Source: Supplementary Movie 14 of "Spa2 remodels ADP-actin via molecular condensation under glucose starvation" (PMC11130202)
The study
The authors ask which proteins act on actin when yeast cells are starved of energy, and use purified proteins to test what Spa2 and pieces of it do to actin in different nucleotide states (ATP, ADP-Pi, ADP).

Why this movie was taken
It is the ADP-Pi-actin test in a series of polymerization assays. There are no cells. Purified actin (3 µM; the paper describes preparation from rabbit muscle), 10% labelled with Oregon Green 488 and 0.5% with biotin, is filmed by TIRF microscopy near a coated coverslip, in buffer containing 60 mM potassium phosphate. Grey-white signal is labelled actin; Spa2 is not shown by a separate marker. Three panels, left to right: ADP-Pi-actin alone, plus Spa2(1-535), plus Spa2(281-535), each fragment at 10 nM. The printed clock (min:s) runs from 00:00 to 10:00, one frame every 5 s. Scale bar listed as 2 µm.

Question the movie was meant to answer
Does either Spa2 fragment change how many ADP-Pi-actin filaments form, or how fast they grow, compared with actin alone?

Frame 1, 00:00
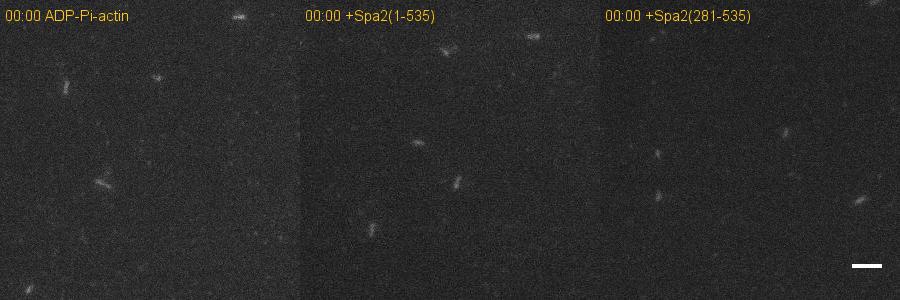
Purified actin here is at the very start of assembly. Monomers must first form small, unstable oligomers, and only nuclei that survive this slow step elongate, mostly by subunit addition at the fast-growing barbed end. Because 60 mM phosphate should keep ADP filaments loaded with Pi, subunits probably dissociate more slowly and the critical concentration falls below that of ADP-actin, so 3 µM should support net growth. In other work ADP-Pi subunits left barbed ends at about 0.16 per second, against 5.8 for ADP subunits [PMC3181223]. The sparse biotin presumably tethers filaments to the coverslip, where TIRF detects them over unassembled actin in solution.

Spa2 is a polarisome scaffold, and at 10 nM each fragment is outnumbered 300-fold by actin. It could therefore matter by promoting nucleation, which would give more filaments, or by acting at ends, which would change their elongation; the two effects need separate readouts.

Each reaction already holds about four or five short filaments or seeds, roughly 0.5–1 µm long, or a few hundred subunits at most. The actin-alone close-up contains one of these seeds; the much fainter specks around it could be tiny oligomers, single labelled molecules or noise. Nucleation therefore preceded time zero, probably during mixing and loading, and neither fragment has produced an obvious excess of filaments. Growth rates cannot be judged from one frame.

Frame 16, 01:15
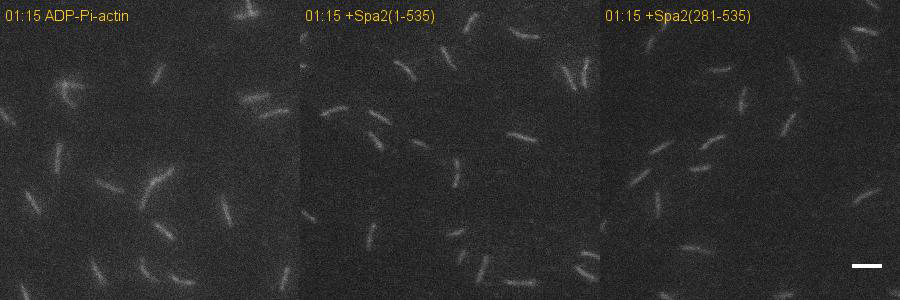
Actin is assembling at a similar pace in all three reactions: each now shows roughly 20 to 22 filaments, mostly 1.5–2 µm long. Filaments I can follow mostly lengthen at about 5–7 subunits per second in every reaction. One actin-alone filament is a little slower, growing from about 1.1 to 1.9 µm in 75 s. One filament with Spa2(1-535) lengthens slightly at first and then stays near 1.4 µm, perhaps because its end is blocked by the surface or inactive.

Many newcomers appear within about 10 s already over 1 µm long, too fast for growth at that rate. They probably nucleated in solution and then landed on the tethering surface, so the rising count mixes nucleation with capture. One actin-alone filament swings through nearly a right angle, as if held at few points. Joined or crossed filaments there are probably chance contacts, since no branching factor was listed.

So far, neither fragment clearly changes filament number or elongation.

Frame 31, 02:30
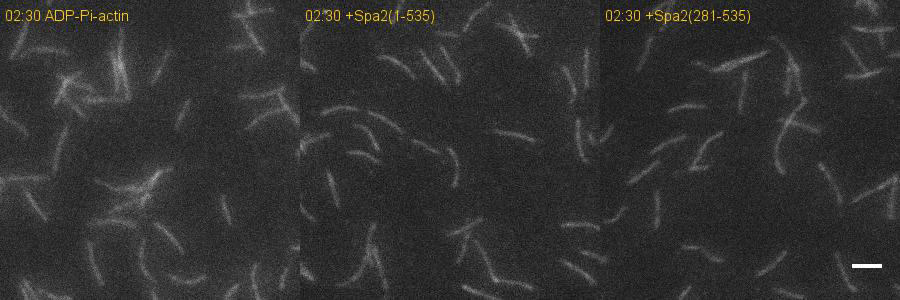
Actin keeps elongating while more filaments accumulate, and neither Spa2 fragment yet separates its reaction from actin alone. Growing filaments gain roughly 0.8–1.4 µm in 75 s in each reaction, about 4–7 subunits per second. ATP-actin at 3 µM would be expected from other work to add nearer 30 per second, so this slower growth fits ADP-type monomers, with phosphate probably limiting subunit loss.

Growth can also stop and restart. The Spa2(1-535) filament that had stalled near 1.4 µm stays so until about 01:35, then extends one end to about 2.6 µm, so its end was inactive for a time rather than permanently blocked. Single filaments with actin alone and with Spa2(281-535) hardly lengthen, so stalling does not require Spa2.

Filament numbers rise to roughly 33–40 per reaction, highest with actin alone. Newcomers are now often 2–3 µm long: one about 3 µm long appears beside the actin-alone cluster within 5 s, far too quickly for growth from a surface nucleus. This strengthens the case for solution growth followed by landing, so surface counts remain an indirect measure of nucleation.

Filaments overlap into brighter clusters, most prominently with actin alone, so crossing or loose association cannot be credited to Spa2 crosslinking.

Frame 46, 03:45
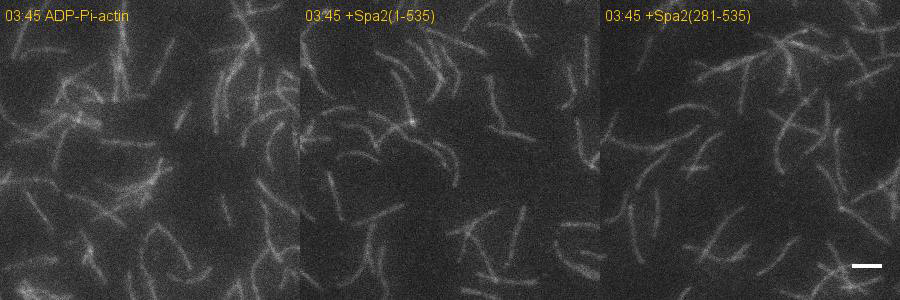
Actin is still adding subunits at much the same rate with or without Spa2. Isolated filaments in all three reactions gain very roughly 0.7–1 µm in 75 s, about 4–5 subunits per second, so monomer depletion is not yet obviously slowing growth. Two short actin-alone filaments barely lengthen, perhaps because their ends are damaged or blocked. One of them pivots early in the interval, suggesting a loose tether; at about 03:30 a second short filament joins it, forming a V and then lying alongside it.

Surface capture is shown more directly here. With actin alone, one filament appears about 3.4 µm long by 02:40, then gains only about 0.8 µm over 50 s. Another lands at 02:50 and within 10 s has swung to a new angle about its far end, where it stays attached and keeps growing. Captured filaments can therefore be held at one point at first and still remain bound.

All networks become denser, actin alone at least as much as the others, giving no sign of strong Spa2-driven nucleation. Bright meeting points now form with both fragments, and a radiating cluster assembles abruptly with Spa2(281-535). Actin alone also gathers side-by-side filaments, so overlap remains the simpler explanation over Spa2 crosslinking.

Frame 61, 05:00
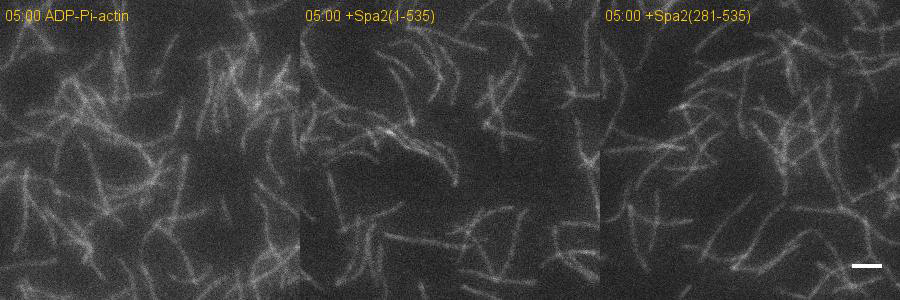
Actin keeps elongating with little sign of slowing, and the filaments it supplies from solution are getting longer. A clear actin-alone filament gains about 1 µm in its first 50 s, before its end meets a short, stalled neighbour; isolated filaments with either Spa2 fragment add about 1 µm over 75 s, so the few that can be followed grow at roughly 4–7 subunits per second. Filaments about 4–5 µm long join the actin-alone network between 04:20 and 04:50, and one nearly 6 µm long appears with Spa2(1-535) in the last 10 s. Newcomers were 2–3 µm long earlier, as expected if they age and elongate in solution before landing.

Filaments align into brighter strands with actin alone and with Spa2(1-535), probably because landing filaments settle along others. With Spa2(281-535), arriving filaments converge into a bright junction by 04:00. Its side-by-side overlap shortens and dims by 05:00, yet the filament ends still meet there. That contact could be a weak crosslink or simply filaments pinned close together by tethers. Actin alone remains at least as crowded, still arguing against strong nucleation by Spa2, although overlap now makes counting unreliable.

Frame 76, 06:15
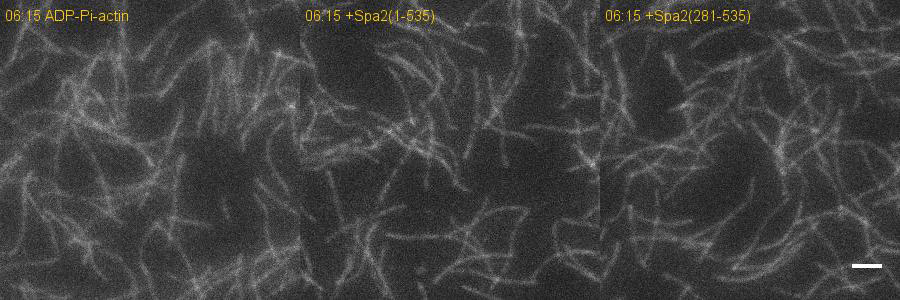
Actin is still elongating, and most of the added polymer arrives as long filaments captured from solution. With Spa2(281-535), one filament next to an open area extends its free end steadily by roughly 1 µm in 75 s, about 5–6 subunits per second, so net growth has not obviously slowed. With actin alone, a filament about 5 µm long appears between 05:25 and 05:40; growth at that rate would need several minutes, so it almost certainly landed. A short, isolated actin-alone filament stays the same length throughout, and one with Spa2(1-535) also gains little.

Filaments collect side by side in all three reactions, including new aligned groups with actin alone and with Spa2(281-535). The bright Spa2(1-535) strand splays into separate filaments, arguing against stable bundling there. Both Spa2 reactions fill in, but neither clearly exceeds actin alone. Actin alone looks hazier, probably from bleaching, focus or filaments lying above the surface, so its dimming is not evidence of depolymerization.

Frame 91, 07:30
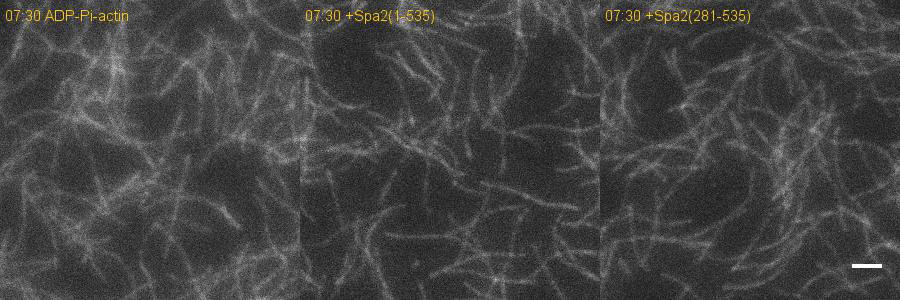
Actin polymer keeps reaching the surface mainly as long filaments from solution. With actin alone, an arched filament about 6 µm long settles just after 06:15, and another long, curved one between 06:50 and 07:05. With Spa2(1-535), a filament of 6–7 µm lands across an open area over that second interval and stays. At about 5 subunits per second, 6 µm takes roughly 7 min, so these filaments probably nucleated around mixing, though end-to-end annealing could also lengthen them. Similar landing lengths fit similar elongation with and without this fragment.

The short, stalled actin-alone filament is no longer distinct once the curved one lands over its position at 06:55. The curved filament is brighter from that moment just where the short one lay, so the two probably lie side by side and the short one has not depolymerized. A bright contact at the arch's end flashes at 06:55, returns by 07:20 and loosens by 07:30, so actin also gathers transiently without Spa2. Filaments crowd and align further with Spa2(281-535), probably by accumulation, but crosslinking cannot be excluded. Actin alone remains the densest network, and crowding now leaves few free ends for measuring growth.

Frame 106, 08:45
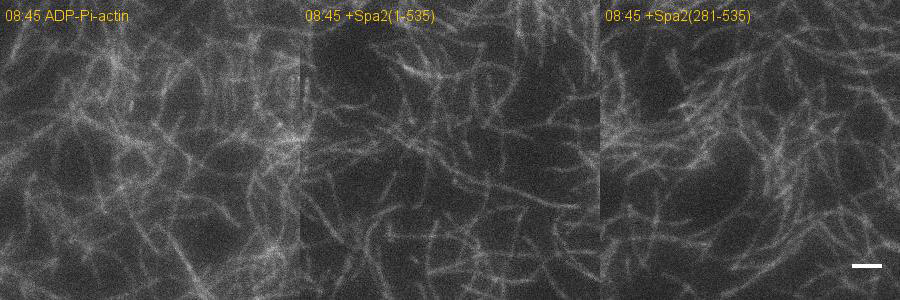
Actin mass near the surface is still rising, mainly by capture of long filaments. With actin alone, a straight strand at least 4–5 µm long brightens within 5 s, by 08:00, along the course of a fainter filament already there, and stays. A newcomer has probably landed along it, so side-by-side association does not need Spa2. Another filament lands nearby, nearly straight at 08:30, and is bowed by 08:45, as expected for a flexible polymer held at few points.

The curved actin-alone filament that covered the stalled one barely extends its free end in 75 s, nor does the visible end of the long Spa2(1-535) filament. These may be slow pointed ends or blocked barbed ends, so they do not show that assembly has stopped. The curved filament's bright end segment persists, favouring a hidden short filament over its loss.

With Spa2(1-535), a filament at least 6 µm long lands at 08:25 and lies along the splayed group, which brightens there by 08:30; this is capture onto existing filaments rather than the group drawing itself together. With Spa2(281-535), an aligned swath thickens. Crosslinking is possible, but capture and crowding could explain both. Actin alone remains densest, giving no sign of Spa2-enhanced nucleation.

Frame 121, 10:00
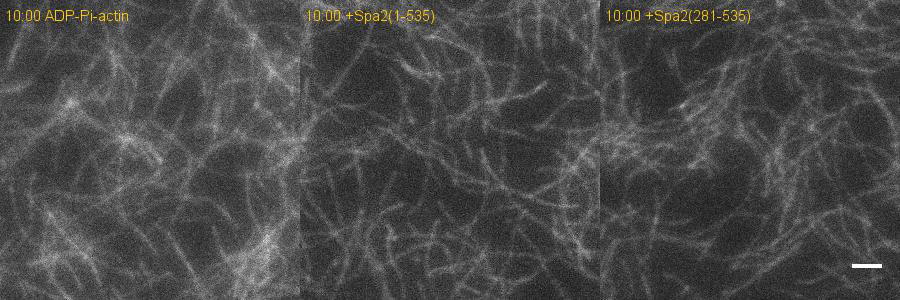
Actin polymer is still accumulating at the surface, by abrupt capture and regrouping more than by visible tip growth. With Spa2(1-535), a tangled cluster of filaments fills an open area between 09:10 and 09:25, the largest single arrival in that reaction, and another filament nearly 4 µm long appears between 09:35 and 09:50; both are far faster than 5 subunits per second allows. The tangle probably formed, or partly formed, in solution. The Spa2(281-535) network hardly changes; its aligned swath persists, so it could be held by crosslinks or simply by tethers and crowding.

With actin alone, a tightly curved strand is bright at 09:10, weakens at 09:15–09:20 and is back by 09:25. Such bending, sharp for a filament whose persistence length was about 8.5 µm in other work [PMC11786770], suggests restraint by tethers or neighbours, with part of it moving in and out of TIRF range. A bright, crowded patch also builds up there without Spa2, so the Spa2(1-535) tangle need not be crosslinked.

Over ten minutes, neither fragment at 10 nM visibly boosts ADP-Pi-actin assembly: early growth rates matched, and actin alone ends at least as dense. Small effects remain possible, since capture and crowding obscure counts in these single fields.

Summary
Purified actin first forms nuclei, which then elongate by adding subunits at their ends. Phosphate should favour the ADP-Pi state and slow subunit loss. At 00:00 each reaction held only four or five filaments, about 0.5–1 µm long. By 01:15 each had roughly 20–22, and by 02:30 roughly 33–40, most with actin alone. Growing filaments added roughly 4–7 subunits per second in all three reactions, with no more than a slight decline by 06:15, when few free ends could be followed; a few barely grew. Many filaments appeared too suddenly to have grown in place, so they probably assembled in solution and were captured by the biotin-tethering surface. The longest newcomers rose from 1–2 µm around 01:15 to 6–7 µm by 07:30, as expected if filaments age and lengthen before landing. From about 02:30 onward, filaments increasingly overlapped, aligned and regrouped in all three reactions. By 10:00 each formed a crowded network, densest and haziest with actin alone. Late on, capture and rearrangement added more visible polymer than measurable tip growth. A stalled filament lost about half its brightness by 06:15 with little change in length, so bleaching makes brightness an underestimate of polymer.

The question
Neither fragment at 10 nM visibly increases filament number or elongation of ADP-Pi-actin. Filament number is best judged up to 02:30, when counts are similar and slightly higher with actin alone; by 05:00 overlap makes counting unreliable, although actin alone still looks at least as crowded. Growth of isolated filaments gives similar rates in all three. The paper's companion movie with 3 µM ADP-actin shows that such an assay can reveal an effect: at 01:15 about 35 separate objects are detected with either fragment at 10 nM, against about 6 with actin alone. The lack of an excess here is therefore informative. The movie answers partly: it argues against strong nucleation or acceleration, but cannot exclude small effects. It shows one field per condition, surface counts mix nucleation with landing, only a few filaments could be followed late, and barbed and pointed ends were not identified. It also cannot confirm the nucleotide state or whether Spa2 bound.

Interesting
1. Filaments land at increasing length in all reactions, so surface density reports capture as well as nucleation. I am fairly sure of landing, but less sure how much end-to-end annealing contributes. Bulk pyrene assays would measure assembly independently of capture; mixing two colours of preformed filaments would reveal annealing.

2. Some filaments barely grow while neighbours elongate, including a short actin-alone filament through 06:15. One filament with Spa2(1-535) stalled until about 01:35 and then grew again, so at least one stall was reversible. In other TIRF assays with ATP-actin, barbed ends pause occasionally and pointed ends are mostly inactive [PMC4375888]; surface blocking or damage could explain the lasting stalls. The stall is clear, the cause is a guess. Varying tether density and marking end polarity with a second actin colour would help.

3. An aligned swath thickens with Spa2(281-535) by 08:45 and persists to 10:00, and with Spa2(1-535) a tangled cluster arrives between 09:10 and 09:25. Weak crosslinking is possible, but my confidence is low because actin alone also forms side-by-side strands and a bright crowded patch, the Spa2(1-535) strand splayed by 06:15, and the brightening there at 08:25–08:30 came from a long filament landing along others. Labelled Spa2, low-speed sedimentation of preformed ADP-Pi filaments and a Spa2 dose series would test this.

